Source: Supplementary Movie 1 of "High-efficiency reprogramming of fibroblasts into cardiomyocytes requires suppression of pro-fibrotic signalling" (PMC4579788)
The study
The authors use retroviruses to force expression of cardiac transcription factors in mouse fibroblasts, with or without muscle microRNAs and small molecules, and test how pro-fibrotic signalling (TGF-β and ROCK pathways) affects conversion to cardiomyocyte-like cells.

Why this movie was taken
It is the basic example of the four-factor condition. Mouse embryonic fibroblasts (C57BL/6, E14.5) were infected with retroviruses carrying GATA4, Hand2, Mef2C and Tbx5 (GHMT) and kept in induction medium for about one month; the caption names no added microRNA or drug. Single panel of a living culture, greyscale transmitted light (looks like phase contrast), with no fluorescent marker, so brightness does not report any particular molecule. According to the methods, videos of this kind were taken on an inverted microscope with a CCD camera at 25 °C. 61 frames; frame interval, playback speed and scale are not given, and no clock or scale bar is visible in the frames supplied.

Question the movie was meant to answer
Do any cells in this culture show spontaneous contraction and, if so, where in the field and with what timing?

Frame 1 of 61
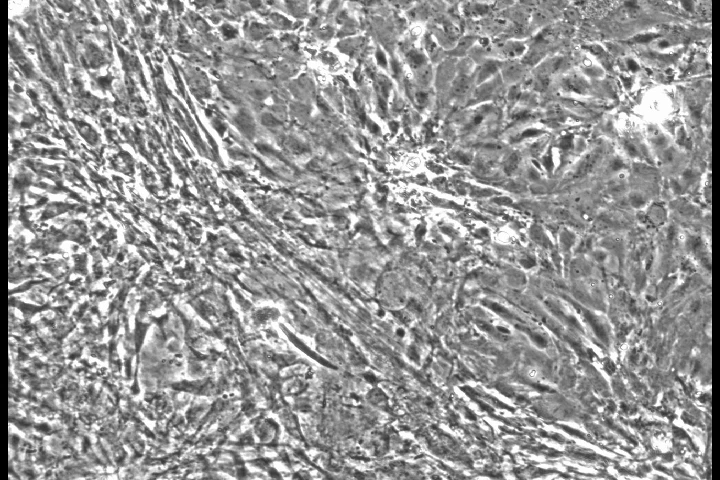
Mouse embryonic fibroblasts have spent about a month under forced GATA4, Hand2, Mef2C and Tbx5, factors that together activate heart-muscle genes and help silence fibroblast ones. A cell that converts far enough builds sarcomeres and calcium-handling machinery. It can then fire on its own, each calcium rise letting myosin pull on actin until calcium is pumped away and the cell relaxes. In other work conversion is inefficient, and TGF-β and ROCK signalling favours a myofibroblast state of stress fibres and matrix, which probably opposes it. The movie asks whether any cells here beat, where and when.

The culture is now confluent and uneven. Spindle-shaped cells lie in long parallel bundles running diagonally across the field, the arrangement crowded fibroblasts adopt, while flatter, polygonal cells pack the sheet on the other side. Between them, cells converge on a few dense, phase-bright foci, probably piled-up or rounded cells, some perhaps dying. A large rounded, flat cell or patch lies just below the central focus.

None of these shapes identifies a cardiomyocyte: sarcomeres are not resolved, and one frame cannot show beating. The evidence to look for is quick, reversible, repeated shortening, with neighbours possibly tugged passively. At 25 °C, any beating should be slower than at body temperature.

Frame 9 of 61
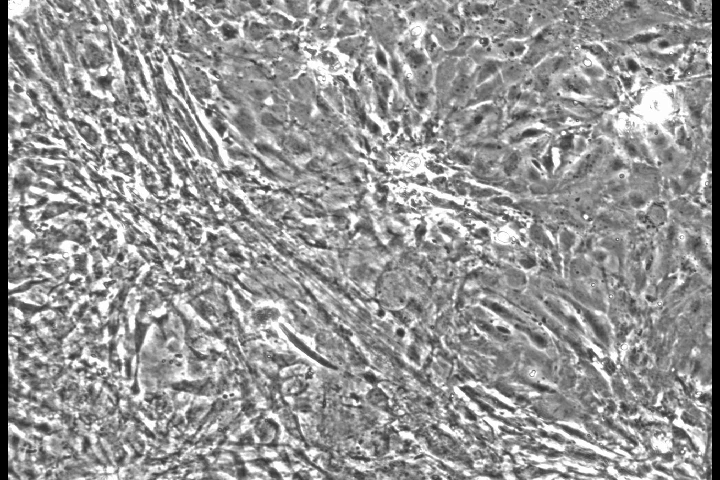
A small strip of cells is beating while the rest of the culture stays still. It lies along the edge of the main spindle-cell bundle, where the bundle faces the flat sheet, between it and the central focus. A small, dark, tapered cell or process in its middle twitches slightly at frame 4 and is back by frame 5. It is then pulled sharply at frame 6, has nearly returned by frame 8, and moves again at frame 9. The tissue around it moves too, but the bright foci and flat cells beyond do not.

Shortening that reverses within a frame or two and then recurs in the same place is what phasic, calcium-triggered contraction should look like; crawling would not bring a cell back to its starting shape. Probably calcium release switches on myosin in one or more converted cells, and recoil follows as calcium is pumped away and the stretched neighbours spring back. Which cells generate the force and which are dragged cannot be told here. Everywhere else, stillness fits cells that remain fibroblast-like or express cardiac genes without working sarcomeres.

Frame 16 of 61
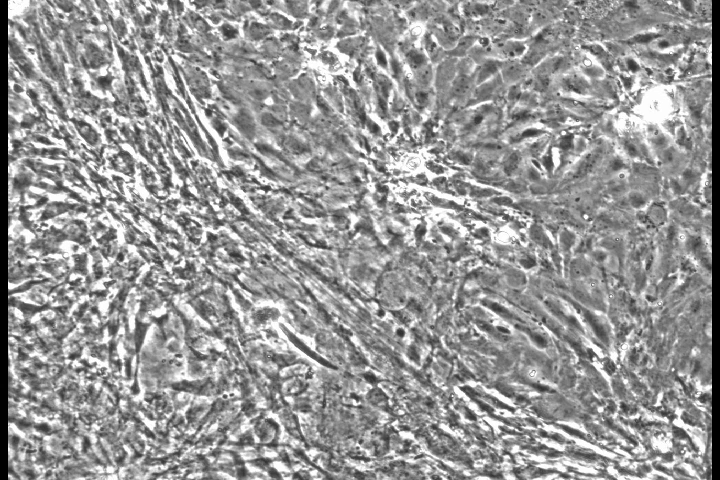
The beating strip pulls again, and this time the contraction travels. Its middle shortens strongly at frame 10, then movement passes along the strip toward the large rounded flat cell and reaches that far end at frames 11 and 12, as the middle is already recoiling. The whole strip then quietens, apart from a small twitch on its other side at frame 14, until the dark cell in the middle is pulled once more at frame 16.

A pull that runs on from place to place suggests excitation spreading rather than one cell tugging everything at once. One explanation is a calcium wave inside a long cell, each release site triggering the next, as in cardiac myocytes (PMC13754233). Another is a relay between neighbouring converted cells through gap junctions. A purely mechanical tug seems less likely, because the far end moves most after the middle has begun to let go. The rest lets calcium stores refill and the release channels recover, which probably helps set the spacing of the next event. The spindle bundle and the cells round the bright foci stay still, so the force is damped within a short distance.

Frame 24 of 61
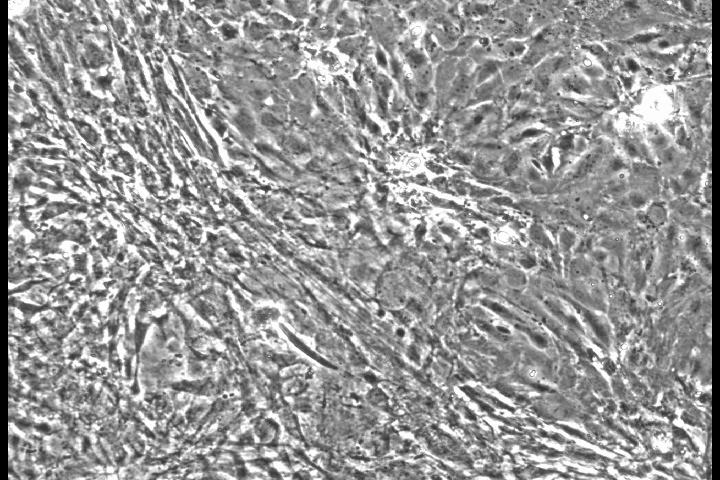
The strip goes through another burst and ends it with a second travelling contraction. Its dark middle cell is pulled at frames 17 and 18, partly relaxes, and shortens again near frame 21. Movement then passes toward the large rounded flat cell, reaching the far end mainly at frame 22 and fading by frame 24, when the strip has almost returned to rest. The previous wave reached that end about 11 frames earlier.

The middle twitches more often than the far end. Probably a pacemaking site there releases calcium repeatedly, while only some releases spread the full length; several partly coupled cells firing out of step would look similar.

The surrounding sheet gives this beat something to work against. Fibroblasts and myofibroblasts typically hold steady, ROCK-dependent tension on stress fibres anchored in matrix, and such a loaded sheet would act as a spring, returning the strip to the same shape after each pull. It would also hide a weak beater, and may explain why the bundle next to the strip barely moves.

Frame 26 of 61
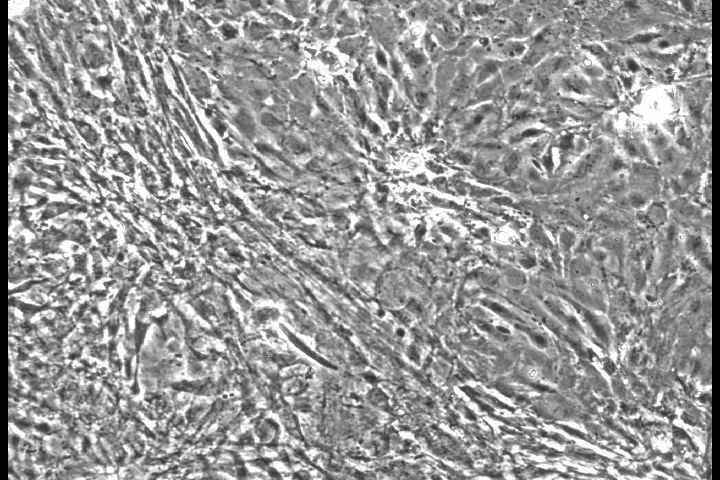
The strip rests between beats. The dark cell in its middle and the tissue at both ends sit in the shapes they take up after each earlier recoil, and this is one of the stillest moments so far. A slight change in picture texture at frame 25 affects cells across the entire field alike, so it is not a pull by the bundle.

Rest here is part of the cycle, not a failure to convert: calcium is probably back in the stores, myosin has let go, and the strip is held at its resting length by its neighbours. The full return matters for interpretation. A fibroblast or myofibroblast that tightened its stress fibres would be expected to hold the new tension and keep its new shape, whereas these cells have been repeatedly displaced and have come back. The next event depends on a spontaneous trigger, either a drift of the membrane toward threshold or a calcium store that has refilled enough to discharge; this movie cannot say which.

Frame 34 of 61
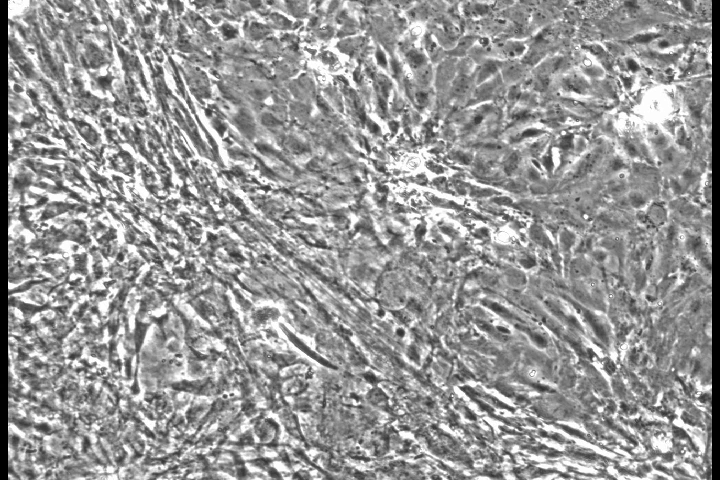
The strip beats again after its pause, and a third contraction wave runs along it. The middle shortens abruptly at frame 28 and its dark cell is back in place by frame 30. By then the part nearer the large rounded flat cell is moving, and the wave reaches the far end at frames 31 and 32, some 10 frames after the last one arrived there. The middle does not wait long: it is pulled again at frames 33 and 34, just after the far end settles.

Each wave has run the same way, toward the rounded flat cell, so the trigger probably lies in the middle of the strip or beyond it on the other side. In heart cells with damaged membranes, calcium waves likewise produce asynchronous, travelling contractions within single myocytes (PMC9842683); here the comparison is only that local calcium release can move contraction along a cell. A mature, electrically driven cardiomyocyte would shorten along its whole length nearly at once, so the staggered pull suggests immature calcium release or loosely coupled cells. The foci, flat sheet and spindle bundle show no comparable pull.

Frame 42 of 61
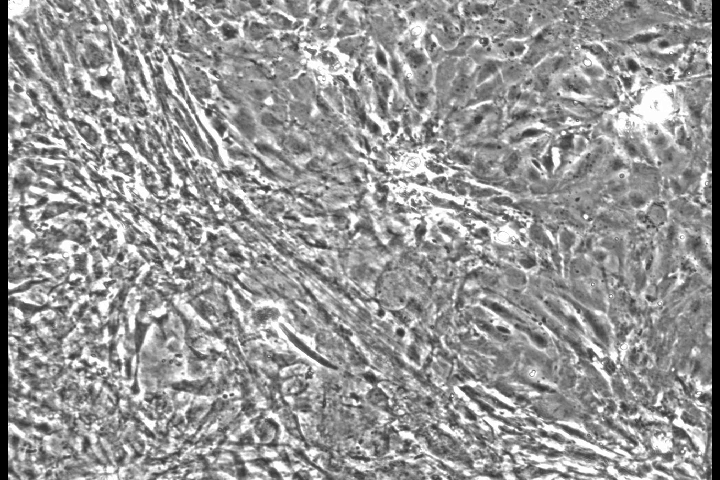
The strip keeps beating in bursts. Its middle and the tissue on both sides of it are displaced at frames 36 and 37, everything relaxes at frames 38 to 40, and a new pull begins at frame 41. By frame 42 movement has reached the end next to the large rounded flat cell, about 10 frames after the last arrival there. The shortening at frames 36 and 37 did not carry to that end, so again only some of the contractions spread the full length.

The far end is therefore behaving more regularly than the middle. A region that needs time to recover would do this: it responds to a trigger only once its channels and stores are ready, and so filters out the extra twitches. That is a guess, and two cells with different rhythms would also explain it.

In other work, most fibroblasts given these factors switch on cardiac proteins without building contractile structures (PMC6800441). The strip has crossed that barrier to contraction, whatever its exact identity; its still neighbours may be partly converted or not converted at all, which phase contrast cannot tell apart.

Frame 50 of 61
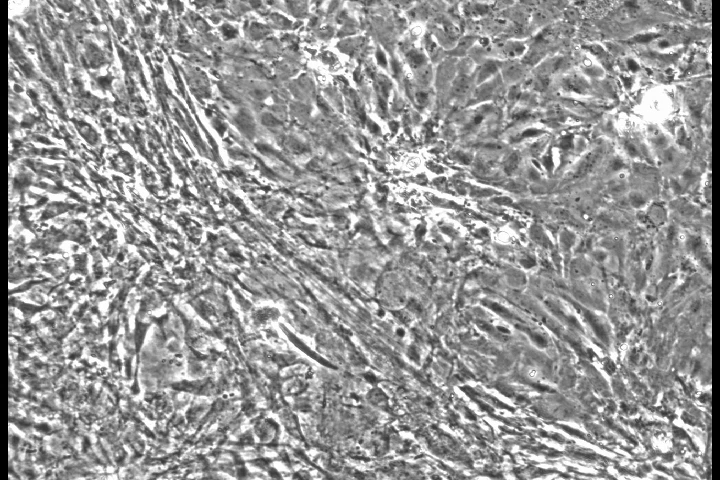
The strip finishes one contraction, rests briefly, and then makes its strongest pull yet. At frame 43 the far end is still moving as the fourth wave passes out of it, the middle twitches once more at frame 44, and the strip is almost at rest at frame 46. Small movements follow in the middle and the part away from the large rounded flat cell. At frame 50 the dark middle cell is abruptly bent and displaced, with the tissue around it drawn in the same direction.

The jump is confined to the strip: the bright foci and most of the sheet do not follow, so neither drift nor focus explains it. Beats of unequal strength suggest that the amount of calcium released, or the number of cells taking part, varies from one event to the next. A larger release after a quieter spell would fit stores that had longer to fill, although a frame simply caught nearer the peak would look the same. Since pulls last only a frame or two, their true height is poorly sampled.

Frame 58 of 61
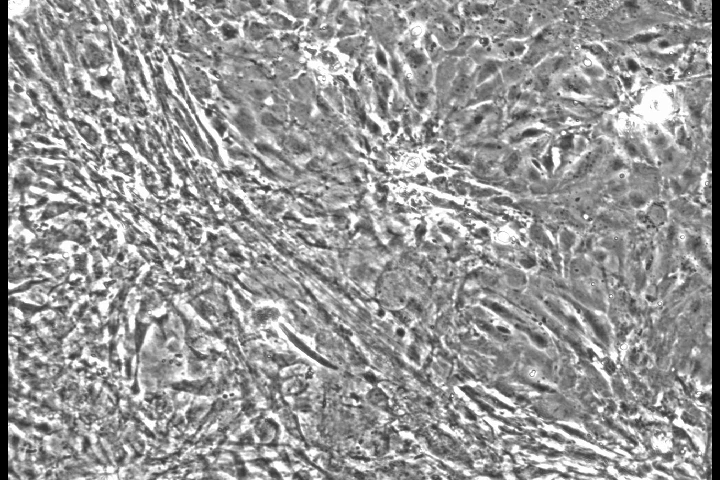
The strong pull releases and turns into the clearest travelling contraction so far. The dark middle cell is still displaced at frame 51 and almost back by frame 52. Meanwhile the moving zone shifts step by step toward the large rounded flat cell, reaching the far end at frames 53 to 55, about 11 frames after the last wave got there. The middle is at rest at frames 55 and 56. A new movement then begins on the side away from the rounded cell and reaches the middle by frame 58.

That sequence, shortening, recoil behind the moving zone and then a fresh start, is difficult to explain by anything passive. Behind the front calcium is probably being pumped back and myosin is letting go while the front still advances. The new movement starts on the opposite side from the end the wave has just left, so a single trigger site on that side is possible, but earlier pulls seemed to start in the middle, so the start may shift. The aligned spindle cells beside the strip are barely dragged.

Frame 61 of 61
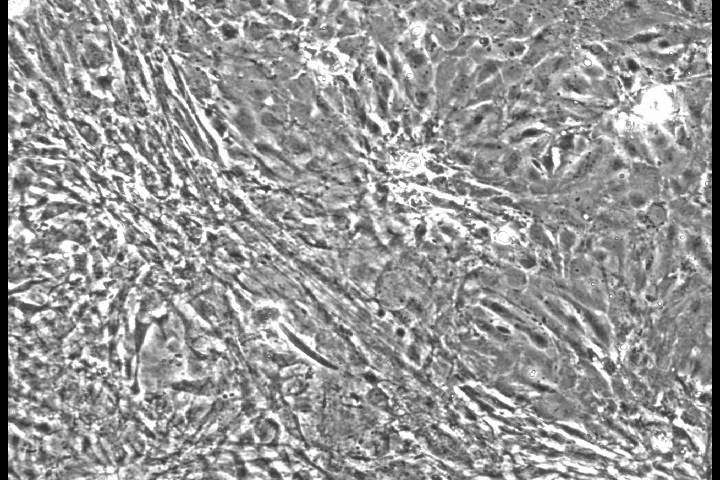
The strip completes a last pull and recoils as the movie ends. Its dark middle cell is still displaced at frame 59, has returned by frame 60 and is at rest at frame 61, when slight movement remains only in the half nearer the large rounded flat cell. Whether that is the end of this contraction or the start of another wave cannot be told.

Over the whole movie this one strip has contracted and relaxed repeatedly, with five waves reaching its far end 9 to 11 frames apart and more frequent, uneven twitches in its middle. Everything else has stayed nearly still. A lone beating patch in a quiet sheet fits conversion by four factors alone being possible but rare or incomplete. In other work, blocking TGF-β and ROCK signalling gave more efficient and earlier beating (PMC8247073), but this movie has no comparison to test that. The strip's identity is also inferred from its behaviour: sarcomere and troponin staining would be needed to separate a reprogrammed heart-like cell from, for example, a skeletal muscle cell carried over from the embryo.

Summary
Forced GATA4, Hand2, Mef2C and Tbx5 can switch fibroblasts toward a heart-muscle programme. A cell that beats needs sarcomeres, rhythmic calcium release and a spontaneous trigger; relaxation follows when calcium is pumped away. Fibroblasts instead typically hold steady, ROCK-dependent tension on stress fibres.

After about a month, this confluent culture combines aligned spindle-cell bundles, flatter polygonal cells and dense foci on which cells converge. One strip of cells beats throughout. It lies along the edge of the main spindle bundle where this faces the flat sheet, and is about three times as long as the large rounded flat cell is wide. Its middle is pulled and recoils many times, for example at frames 6, 10, 18, 21, 28, 34, 37, 41, 50 and 58 to 59. It returns to the same resting shape between bursts, as at frames 15, 24 to 26, 38 to 40, 46, 55 and 60 to 61. Five times the contraction travels along the strip to the end beside the large rounded flat cell. Most of the sheet stays still.

The strip probably contains one long converted cell or a few loosely coupled ones. The unknown frame interval prevents conversion to seconds.

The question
Yes: one strip of cells contracts spontaneously, at the border between the spindle bundle and the flat sheet. Its movement is local, abrupt, reversible and repeated, while distant cells hold still, so drift and focus do not explain it. Its far end is the best clock: waves arrive near frames 11, 23, 32, 43 and 54, 9 to 11 frames apart and close to 11 on average. The middle is less regular, with pulls lasting one or two frames and often only 3 to 7 frames apart; brief twitches may be undersampled. I found no second convincing site. Faint flickers in the bundle and beside the pale flat cell on the far side of it are too small to call beats. The movie shows that a patch under four factors can contract; it does not prove cardiac identity, measure efficiency or, without a comparison condition, test TGF-β or ROCK.

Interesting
First, the contraction travels. Five waves run toward the large rounded flat cell, each taking about two to five frames from the middle to the end. I am confident of the order and direction, less so of the cause: a calcium wave within one long cell, or a relay between coupled cells. Calcium imaging at higher speed with a membrane label, and blocking gap junctions or the sarcoplasmic reticulum release channels, would separate these.

Second, the middle twitches more often than the far end responds. It could be that only some triggers spread, because the far end needs time to recover, or that two cells have their own rhythms. My confidence in either is low. Calcium imaging of both parts together, with pacing at several rates, would show whether the far end skips triggers.

Third, the beating strip sits at the boundary between aligned bundle and flat sheet. With one strip this may be chance. Unequal factor expression or a softer, less myofibroblast-like surrounding could favour beating there. Mapping many beating sites, with staining for α-smooth-muscle actin, cardiac troponin T, a skeletal muscle marker and the four factors, would test this and the strip's identity.

